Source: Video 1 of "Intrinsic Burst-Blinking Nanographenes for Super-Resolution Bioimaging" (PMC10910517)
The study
The authors synthesise water-compatible nanographene dyes and test them as fluorophores for single-molecule localization microscopy (SMLM), in which positions of single emitters are collected from many raw camera frames to build one image. Samples include amyloid fibrils, living cells and neurons.

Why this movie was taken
It belongs to the test of the dye DBOV-OTEG in different environments. The sample is amyloid fibrils of Aβ1–42 peptide, with no cells, labelled by physical adsorption of DBOV-OTEG. They are imaged in air, without imaging buffer or UV illumination; companion movies use solutions of different pH. Single greyscale panel; grey level is taken to be DBOV-OTEG fluorescence in raw camera frames, not a reconstructed image. The excitation laser for this movie is not stated in the main text. The printed clock runs from 0.000 to 5.000 s over 101 frames, about 50 ms apart, matching the stated exposure. Scale bar 2 µm.

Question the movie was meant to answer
How does the fluorescence of DBOV-OTEG on amyloid fibrils in air behave over time, and where in the field does signal appear?

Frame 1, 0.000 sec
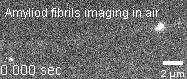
The system here is molecular: Aβ1–42 peptides stacked into amyloid fibrils, with DBOV-OTEG adsorbed on them. In other work such fibrils are cross-β assemblies about 10 nm wide and often micrometres long. The dye has a flat, fused aromatic core carrying glycol chains, and it probably holds on through hydrophobic contact with the fibril surface, without a covalent bond. For localization microscopy, most dye molecules must sit in a dark state while a few emit, so that each can be positioned separately. Many conventional dyes need thiol or oxygen-scavenging buffer, or UV reactivation, to do this. In dry air, with neither, the movie tests whether DBOV-OTEG switches on and off by itself.

At the first exposure only two sites clearly emit: a strong one, slightly elongated and nearly 1 µm across, and a weaker, compact one far from it. No continuous fibril is outlined, so most adsorbed dye is either dark or too dim to rise above camera noise, though sparse labelling would look the same. The compact site could be a single molecule. The larger one is broader than one emitter should appear, so it may hold several dyes or a dye aggregate, although display saturation also widens it. One frame cannot show blinking; that needs the following exposures.

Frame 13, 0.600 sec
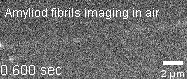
DBOV-OTEG on the fibrils is switching between emitting and dark states in air, with no buffer or UV to drive it. The strong site keeps one brightness to 0.500 s, is barely smaller at 0.550 s and is almost gone by 0.600 s. Losing half of several independent dyes should have shrunk the clipped spot earlier, so one very bright emitter, or a coupled aggregate, fits better. Whether it has entered a dark state or bleached is open.

The compact site dims from 0.200 s, is in the noise at 0.350 s and emits again from 0.400 s within about 0.1 µm. This favours reversible blinking, unless a neighbouring dye took over. Two sites about 1 µm apart, left of mid-field, flash at 0.100 and 0.150 s, and a left-edge site switches on at 0.550 s. In a related DBOV the dark state is a radical cation (PMC11794581); trapped charge here is my guess.

Added together, the exposures so far show dim emission along one shallow slanting line across the whole field, about 18 µm. Dim dye therefore probably outlines a fibril or bundle, and the bursts are its brightest members. The compact site lies over 1 µm off this line.

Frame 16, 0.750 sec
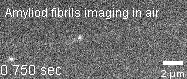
DBOV-OTEG keeps switching at separate sites, so the set of bright dyes changes while only a few shine at once. The dye at the left edge falls close to the noise by 0.650 s and is dark at 0.750 s. Just below it, the compact site seen since the first exposure does the opposite: weak at 0.600 and 0.650 s, it brightens at 0.700 s and is strongest at 0.750 s, unmoved to within about 0.1 µm. This is recovery at a known site rather than a new one. Such a graded rise could come from dark gaps shorter than the 50 ms exposure becoming rarer, or from a second dye joining within the same unresolved spot.

Near mid-field, an emitter appears abruptly at 0.750 s, about 0.5 µm from a faint glow seen at 0.600 s. That offset suggests a different dye, but the earlier glow is too near the noise to be sure. The two bright sites now lie about 7 µm apart, well separated enough to localize individually. The mid-field emitter sits on the slanting line of dim emission, so its attachment to a fibril or bundle is likely; the compact site lies off that line.

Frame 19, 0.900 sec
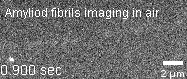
The mid-field DBOV-OTEG emitter completes a short on-period: it shines in three consecutive exposures, 0.750 to 0.850 s, and is dark by 0.900 s, so it emitted for roughly 0.15 s. Its centre stays put to within about 0.1 µm, which fits a dye held firmly on the fibril. With no surrounding solution to supply and remove dye, binding and unbinding is an unlikely cause of such bursts, so a change in the molecule's own electronic state is more probable. The spot looks broader at 0.800 s, but for one exposure only, so noise explains it as well as a second dye does. Whether it went dark reversibly or bleached is unknown.

The lower-left dye, the compact site of the first exposure, keeps emitting throughout. It has been detectable in every exposure since 0.400 s, more than 0.5 s, and is still brightening slightly. Unequal on-times are expected from random switching alone, though different local surroundings could contribute. Only this one site now clearly emits.

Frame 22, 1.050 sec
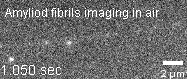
Another DBOV-OTEG emitter has switched on by itself: a site left of mid-field is indistinguishable from noise at 0.950 s, bright at 1.000 s and still emitting at 1.050 s. It lies about 6 µm from the lower-left dye, whereas the earlier mid-field emitter lay about 7 µm away, so this is probably a different molecule rather than the first one recovering. Its spot looks double at 1.000 s but rounder, with nearly the same centre, at 1.050 s, so noise on a fixed dye explains the shape better than movement.

A weaker glow appears about 2.3 µm to its left at 1.050 s. It could be a dye that switched on partway through the exposure, or one that emits dimly, but a single exposure cannot confirm it. Both lie on the slanting line of dim emission, so they probably share a fibril or bundle.

The lower-left site has now emitted in every exposure since 0.400 s, about 0.7 s and more than four times the mid-field burst, which suggests a broad spread of on-times.

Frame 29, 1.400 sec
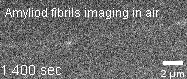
DBOV-OTEG now shows a reversible dark period at the site left of mid-field. The dye there dims after 1.050 s, is almost lost in noise at 1.300 s, then emits clearly again at 1.350 s within about 0.1 µm of its old position, and more weakly at 1.400 s. Recovery argues against bleaching at 1.300 s, unless an unresolved neighbour took over.

The lower-left site dims at 1.150 s, recovers by 1.200 s and is dark at 1.350 and 1.400 s. This ends about 0.95 s of emission without a fully dark exposure, by far the longest moderate-brightness burst so far. The dip could be a dark gap filling part of one exposure; whether the final loss is bleaching remains open.

The glow about 2.5 µm left of the recovering site was real: it persists, dim and diffuse, through 1.200 s and is lost by 1.300 s. These two sites, and fainter flickers toward the upper right edge, all lie on the line of dim emission that the summed exposures show, so they are probably dyes on that fibril or bundle.

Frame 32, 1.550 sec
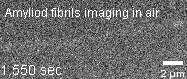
DBOV-OTEG at the site left of mid-field completes a second on-period: it recovers at 1.350 s, brightens at 1.450 s, still emits at 1.500 s at nearly the same position, and is lost in the noise by 1.550 s. This burst lasts about 0.2 s. Its return to one place supports a fixed dye cycling through a dark state, though this latest loss could yet be bleaching.

At 1.450 s a faint extension runs more than 1 µm from this site, toward the upper right, and a dim glow remains along that side at 1.500 s. One fixed dye should not spread that far, so additional weak emitters probably lie alongside it. Part of the glow falls within about 0.1 µm of the earlier mid-field emitter, which may be re-emitting weakly, although it barely exceeds noise. The extension follows the line of dim emission seen in the summed exposures, as does a diffuse glow near the upper right edge, so these are probably dyes on the same fibril or bundle.

The lower-left dye stays at or near the noise, now for about 0.2 s, too short to establish bleaching.

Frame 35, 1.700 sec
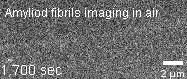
DBOV-OTEG near the left edge of the field emits at two sites about 1.4 µm apart. The upper site glows weakly at 1.600 and 1.650 s and fades toward the noise at 1.700 s. The lower one is barely above noise at 1.600 and 1.650 s, then sharpens into the clearest emitter at 1.700 s. Its centre stays within about 0.1 µm, so a fixed dye spending more of each exposure emitting is likely. It lies within about 0.2 µm of the long-lived lower-left emitter, so that dye has probably returned, more weakly, or a close neighbour has switched on. The upper site is over 1 µm away and must be a different dye.

At 1.600 s the upper site, dim spots left of mid-field and the upper-right glow fall along the slanting line, about 17 µm end to end. Summing the exposures so far fills the gaps between them. It also shows a fainter second strand, rising from the lower-left site toward that line. The lower emitter is therefore probably on another fibril, rather than loosely adsorbed dye.

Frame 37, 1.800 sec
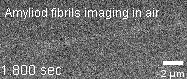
DBOV-OTEG on the fibrils passes into a spell without bright bursts, as the emitters near the left edge switch off. The lower dye, sharp at 1.700 s, dims to a diffuse patch at 1.750 s and is lost by 1.800 s, after about 0.2 s of emission. A dye that turned off partway through the 1.750 s exposure would look dimmer in just this way. The upper site is weak at 1.750 s and fades by 1.800 s; its dip at 1.700 s was too small to separate from noise, so no dark period can be claimed there.

At 1.800 s a faint glow appears left of mid-field, within about 0.2 µm of the site that blinked before, and others toward the upper right along the slanting line. Averaged along that line, dim emission is no lower than usual. Only the bright events have paused, so many weakly or rapidly interrupted dyes are probably still active. Recent losses are too short-lived to count as bleaching.

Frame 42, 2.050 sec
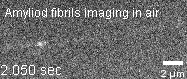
DBOV-OTEG leaves its quiet spell without any external trigger: from 1.850 to 1.950 s individual sites only flicker near the noise, then an emitter between the left edge and the site left of mid-field switches on at 2.000 s. It is brighter and sharper at 2.050 s, with its centre unchanged within about 0.1 µm. A fixed dye that turned on partway through the 2.000 s exposure would brighten this way. A weaker spot about 1 µm to its left appears at 2.000 s but is faint at 2.050 s.

The same two places flashed at 0.100 and 0.150 s, within about 0.1 µm, so both are probably the earlier dyes returning after nearly 2 s. That would make some dark states far longer than the 0.1 to 0.2 s gaps seen so far, although close neighbours cannot be excluded.

Both sites lie on the slanting line, where dim emission persisted through the spell. The quiet spell therefore did not mean that the dye population was exhausted by bleaching.

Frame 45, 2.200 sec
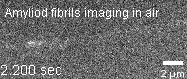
DBOV-OTEG emission passes from one fibril site to its neighbour as two adsorbed dyes switch independently. The emitter that was bright at 2.050 s dims by 2.100 s and then glows weakly at the same place through 2.150 and 2.200 s. About 1 µm to its left, a second site is detectable at 2.100 and 2.150 s and becomes the brightest emitter at 2.200 s. Both sites glow together in all three exposures, so one dye sliding along the fibril is unlikely.

The left site matches the spot seen at 2.000 s and the flash at 0.100 s, so a fixed dye that repeatedly returns is probable. Its signal is elongated and shifted by about 0.2 µm at 2.200 s, which could mean a further unresolved dye or just noise. Faint glows left of mid-field and at the upper right again lie along the line that the summed exposures outline, as expected for many dim dyes on one fibril or bundle.

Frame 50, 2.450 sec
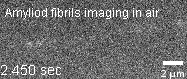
DBOV-OTEG now emits dimly from several fibril sites rather than strongly from one. The left dye of the neighbouring pair loses its brightness after 2.200 s but remains detectable, weakly, through 2.450 s. Its centre settles within about 0.1 µm of one place, so the elongated, shifted signal at 2.200 s was probably a brief extra emitter or noise. Dark gaps shorter than the exposure could lower the average signal, but a persistently dimmer state or several weak dyes would look similar. The right neighbour stays weak. At 2.350 s there is also signal about 0.6 µm further right, close to the glow seen from 1.050 to 1.200 s, so that earlier dye may have returned.

Near the upper right edge, a compact emitter stands out at 2.350 s, broadens at 2.400 s and is fainter by 2.450 s, with little change in position. On average this site has glowed weakly since the start, so this is probably a brightening of a steady, rapidly interrupted emitter. It lies on the slanting line. The weakening here gives no evidence of bleaching.

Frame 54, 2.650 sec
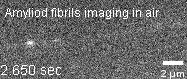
DBOV-OTEG at the left site of the neighbouring pair returns abruptly to strong emission. This site had stayed dim since 2.250 s and is still weak at 2.600 s, but by 2.650 s it is the brightest emitter in the field, with its centre within about 0.1 µm of where it was. The long dim spell was therefore not progressive bleaching of the whole site. One fixed dye may have alternated between a dim, rapidly interrupted regime and steadier emission, perhaps as trapped charge nearby shifted. Equally, a bright dye may have switched on beside a dim one, too close to resolve.

The right neighbour emits weakly through 2.550 s and is lost from 2.600 s, so the two sites again switch independently. A faint spot about 2.5 µm to the right of the bright site appears at 2.650 s, on the slanting line, but has been seen in only one exposure. It and the weak glow at the upper right are as expected for a fibril or bundle carrying many dim dyes.

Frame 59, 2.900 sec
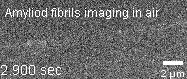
DBOV-OTEG at the left site ends its strong burst within about 0.1 s. It is dimmer at 2.700 s and nearly lost in noise at 2.750 s, then glows weakly near the same place through 2.900 s. This return to the dim level seen before the burst weighs against full bleaching. It still cannot separate one dye with bright and interrupted regimes from a brief bright dye beside a dim one.

About 1.6 µm to its right, another site emits at 2.700 s, is strongest at 2.750 s, vanishes at 2.800 s and returns at 2.850 and, faintly, 2.900 s. That spacing matches the signals at 2.350 s and from 1.050 to 1.200 s better than the closer right neighbour, so a third dye, blinking reversibly, is probable.

The spot 2.5 µm from the left site does not recur. Faint glows at 2.800 and 2.900 s near mid-field fall where the line was weakest. With the line already unbroken in the summed exposures, they fit dim dyes along a continuous fibril or bundle.

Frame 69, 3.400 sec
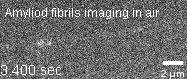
DBOV-OTEG emission passes along the fibril from the third dye to the right neighbour, about 0.4 µm closer to the left site. The third dye brightens at 2.950 and 3.000 s, while the left site still glows, and is lost by 3.050 s. At 2.950 s its signal already stretches toward the neighbour, so both probably emit together, which argues against one dye hopping. From 3.050 s the signal centres about 1.2 µm from the left site, holds to within about 0.1 µm, peaks at 3.200 to 3.250 s and still emits at 3.400 s. The neighbour has probably recovered from its dark state. The left site is near the noise from 3.050 s.

At 3.200 s a mid-field dye flashes for one exposure only, and another site, right of mid-field, glows at 3.200 and 3.250 s. Both lie on the slanting line, the second in its dimmest half, which supports a continuous fibril or bundle with unevenly active dye. At 3.400 s another emitter appears about 1 µm to the right of the neighbour, perhaps a further dye.

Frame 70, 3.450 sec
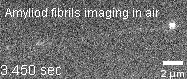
DBOV-OTEG near the upper right edge switches on abruptly. Its site is indistinguishable from noise at 3.400 s, then far outshines every other emitter at 3.450 s. Several independent dyes are unlikely to turn on together within one exposure, so one molecule emitting almost without gaps is the simplest reading, although coupled dyes in an aggregate could switch as a unit. The compact spot, about 0.6 µm across, is probably widened by display saturation. In air, dyes stuck at different orientations would also absorb and emit unequally, which may contribute to the contrast with the dim sites.

On the left, the right neighbour fades to a weak glow, and the emitter about 1 µm to its right drops into the noise after one clear exposure.

The new emitter lies on the slanting line, about 1.2 µm from the strong site of the first half second, so it is a different molecule or aggregate. Because dim emission joins this end to the left of the field in the summed exposures, both ends probably belong to one long fibril or bundle, or to fibrils lying end to end.

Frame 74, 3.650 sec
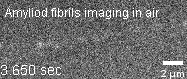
DBOV-OTEG at the upper right ends a strong on-period of about 0.2 s. It shines at one fixed position from 3.450 to 3.550 s, looks smaller at 3.600 s and is indistinguishable from noise at 3.650 s. Display clipping makes a dimmer spot look narrower, so the shrinkage probably means the dye switched off partway through that exposure. A single fall to dark fits one molecule better than several independent dyes, though a coupled aggregate or a hidden step remains possible. Whether it has bleached is unknown.

About 1.3 µm to its right, another site glows faintly at 3.550 s, sharpens at 3.600 s and weakens at 3.650 s. It overlaps in time with the bright dye, so it is a separate emitter, and it lies on the extended slanting line, adding to the case for a fibril at this end.

On the left, the right neighbour's site persists weakly and brightens briefly at 3.600 s, within about 0.2 µm of its earlier glow, consistent with continued interrupted emission.

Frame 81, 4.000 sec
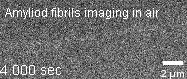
DBOV-OTEG keeps cycling through dark states on the fibrils rather than simply fading away. The right neighbour's dye brightens at 3.700 s and stays clear through 3.850 s, with its centre fixed to about 0.1 µm. It is lost at 3.900 s, returns at the same place at 3.950 s and is near the noise at 4.000 s. This short recovery argues against bleaching at 3.900 s, unless an unresolved dye took over. About 0.9 µm to its left, a glow appears from 3.850 to 3.950 s. It lies about 0.3 µm from the left site, across the line, so it is probably another dye, perhaps on a parallel strand.

At the upper right edge, the dye that was weak at 3.650 s emits again from 3.800 s, is sharpest at 3.900 s and is lost by 4.000 s. The strong dye beside it stays dark, so its bleaching is undecided. A second change there looks more lasting: the weak site about 0.7 µm to the right of that strong dye, which had glowed almost steadily until 3.400 s, shows nothing from 3.650 to 4.000 s. It may have bleached or entered a long dark state.

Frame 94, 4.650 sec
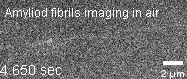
DBOV-OTEG enters its sparsest spell so far: between 4.000 and 4.600 s only one clear event occurs. At 4.150 s the right neighbour's site flashes for a single exposure, within about 0.1 µm of its old place and about as bright as its earlier bursts, so that dye had not bleached when it was lost at 4.000 s. Dim emission averaged along the slanting line continues at near its usual level, so most bright dyes are probably in long dark states while weak or rapidly interrupted ones stay active. Some may have bleached, but the spell does not show that the dye is exhausted.

Faint glows appear near the left edge, by the right neighbour and at the upper right around 4.150 to 4.250 s, and near mid-field at 4.100 s, all on the line. One lies within about 0.3 µm of the strong site of the first half second, but is too weak to identify as that emitter.

By 4.650 s emission recovers at the right neighbour and about 1 µm further right. The glow extends too far for one fixed dye, so two or more weak dyes are probably emitting together.

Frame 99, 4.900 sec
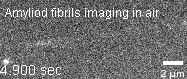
DBOV-OTEG ends its sparsest spell with no external trigger. On the slanting line, the right neighbour and a site about 1 µm beyond it resolve at 4.700 s as two spots, supporting two dyes in the earlier long glow. The farther one sharpens into a clear emitter at 4.750 and 4.800 s while the right neighbour is nearly lost; both glow weakly afterwards, so they switch independently. The farther site is within about 0.2 µm of the emitter seen at 3.400 s, so that dye, or a close neighbour, has probably returned. The original left site stays dark or nearly so.

Near the left edge, an emitter indistinguishable from noise through 4.800 s is the brightest in the field at 4.850 and 4.900 s, with its centre fixed to within about 0.1 µm. Such a strong burst late in the recording shows that the dye was not exhausted. It lies about 0.5 µm beyond the earlier lower-left emitter, too far to be that molecule, so another dye has recovered or emitted for the first time. It sits near the extension of the fainter second strand, so it is probably on that fibril.

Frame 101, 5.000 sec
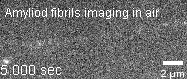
DBOV-OTEG is still blinking when the recording ends, so five seconds of illumination in air have not exhausted the dye, although bleaching of individual molecules is not excluded. The left-edge dye stays bright at 4.950 s and dims slightly at 5.000 s, with its centre fixed to within about 0.1 µm. After at least four exposures of emission, it may have switched off partway through the last one, but no later frame can show this.

On the slanting line, the right neighbour and the site about 1 µm beyond it both glow at 4.950 s; at 5.000 s the farther one weakens while the right neighbour still emits. Toward the upper right, a compact emitter appears at 4.950 s only, about 0.25 µm from the strong site of the first half second. That offset suggests a different dye. A faint glow about 0.7 µm to its right at 5.000 s is probably another, and the edge site emits weakly throughout.

Together with the dim emission that the summed exposures show across mid-field, these sites support dyes along one continuous fibril or bundle, or fibrils laid end to end.

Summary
DBOV-OTEG adsorbed on Aβ1–42 fibrils emits in intermittent bursts in air, without imaging buffer or UV. Usually only one or a few sites are bright, over dim emission that persists along one slanting line. A strong upper-right site shines from 0.000 to 0.550 s and is almost gone by 0.600 s. The mid-field burst lasts about 0.15 s (0.750–0.850 s), while the lower-left site, on since the first exposure, recovers at 0.400 s and emits for about 0.95 s. Several sites go dark and return within about 0.1 µm, as left of mid-field around 1.300–1.350 s. Neighbours about 1 µm apart switch independently from 2.000 s, and both had flashed at 0.100–0.150 s. A second strong emitter fires at the upper right from 3.450 to 3.600 s. After a sparse spell (4.000–4.600 s, with one flash at 4.150 s), a left-edge site shines from 4.850 s to the end. Fixed dyes entering dark states would explain this. In a related DBOV the off state is a radical cation (PMC11794581); the same mechanism here is a guess.

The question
The movie clearly shows intermittent emission continuing for 5 s, with loss and return at the same place (0.350–0.400, 1.300–1.350, 3.900–3.950 s) and recovery after quiet spells (2.000 and 4.850 s). Bursts last from one 50 ms exposure to about 0.95 s; shorter on-times are unresolved. For comparison, a nitrogen-doped relative blinks for about 100 ms, including in air (PMC8283754). Signal is not confined to the bright sites: summed over all exposures, it forms an unbroken line across the whole field, about 18 µm, plus a fainter second strand rising from the lower left toward it. Away from the bright sites, the line's dim emission changes by less than about 10% from the first second to the last, so there is little net bleaching. One weak upper-right site does disappear by 3.650 s and does not return. Single-molecule bleaching rates and excitation dependence remain unknown. No dye-free or fibril-free control is shown, so the dim line could include some scatter or fibril background.

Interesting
First, the outline is continuous and, left of mid-field, broad enough for two strands about 0.5 µm apart. A bundle, or fibrils end to end, is more likely than one single fibril; in other work some Aβ42 fibrils form large bundles by lateral association (PMC7109039). I am confident of the continuity, less of the architecture. Atomic force microscopy of the same field would test it.

Second, the two strongest upper-right emitters (0.000 and 3.450 s), about 1.2 µm apart, far outshine most other sites. Each keeps nearly one brightness, then drops, which argues against several independent dyes. Orientation, local surroundings or coupled aggregates could explain the contrast. Polarization, lifetime and photon antibunching measurements could separate these.

Third, the left site alternates between dim emission and a strong burst at 2.650 s, returns to dim by 2.750–3.000 s, and shows no clear emission afterwards. One dye may change regime with nearby charge, or a second may switch on beside it. I have low confidence in choosing. Sparser labelling, faster exposures and intensity-step analysis in air versus nitrogen would help.

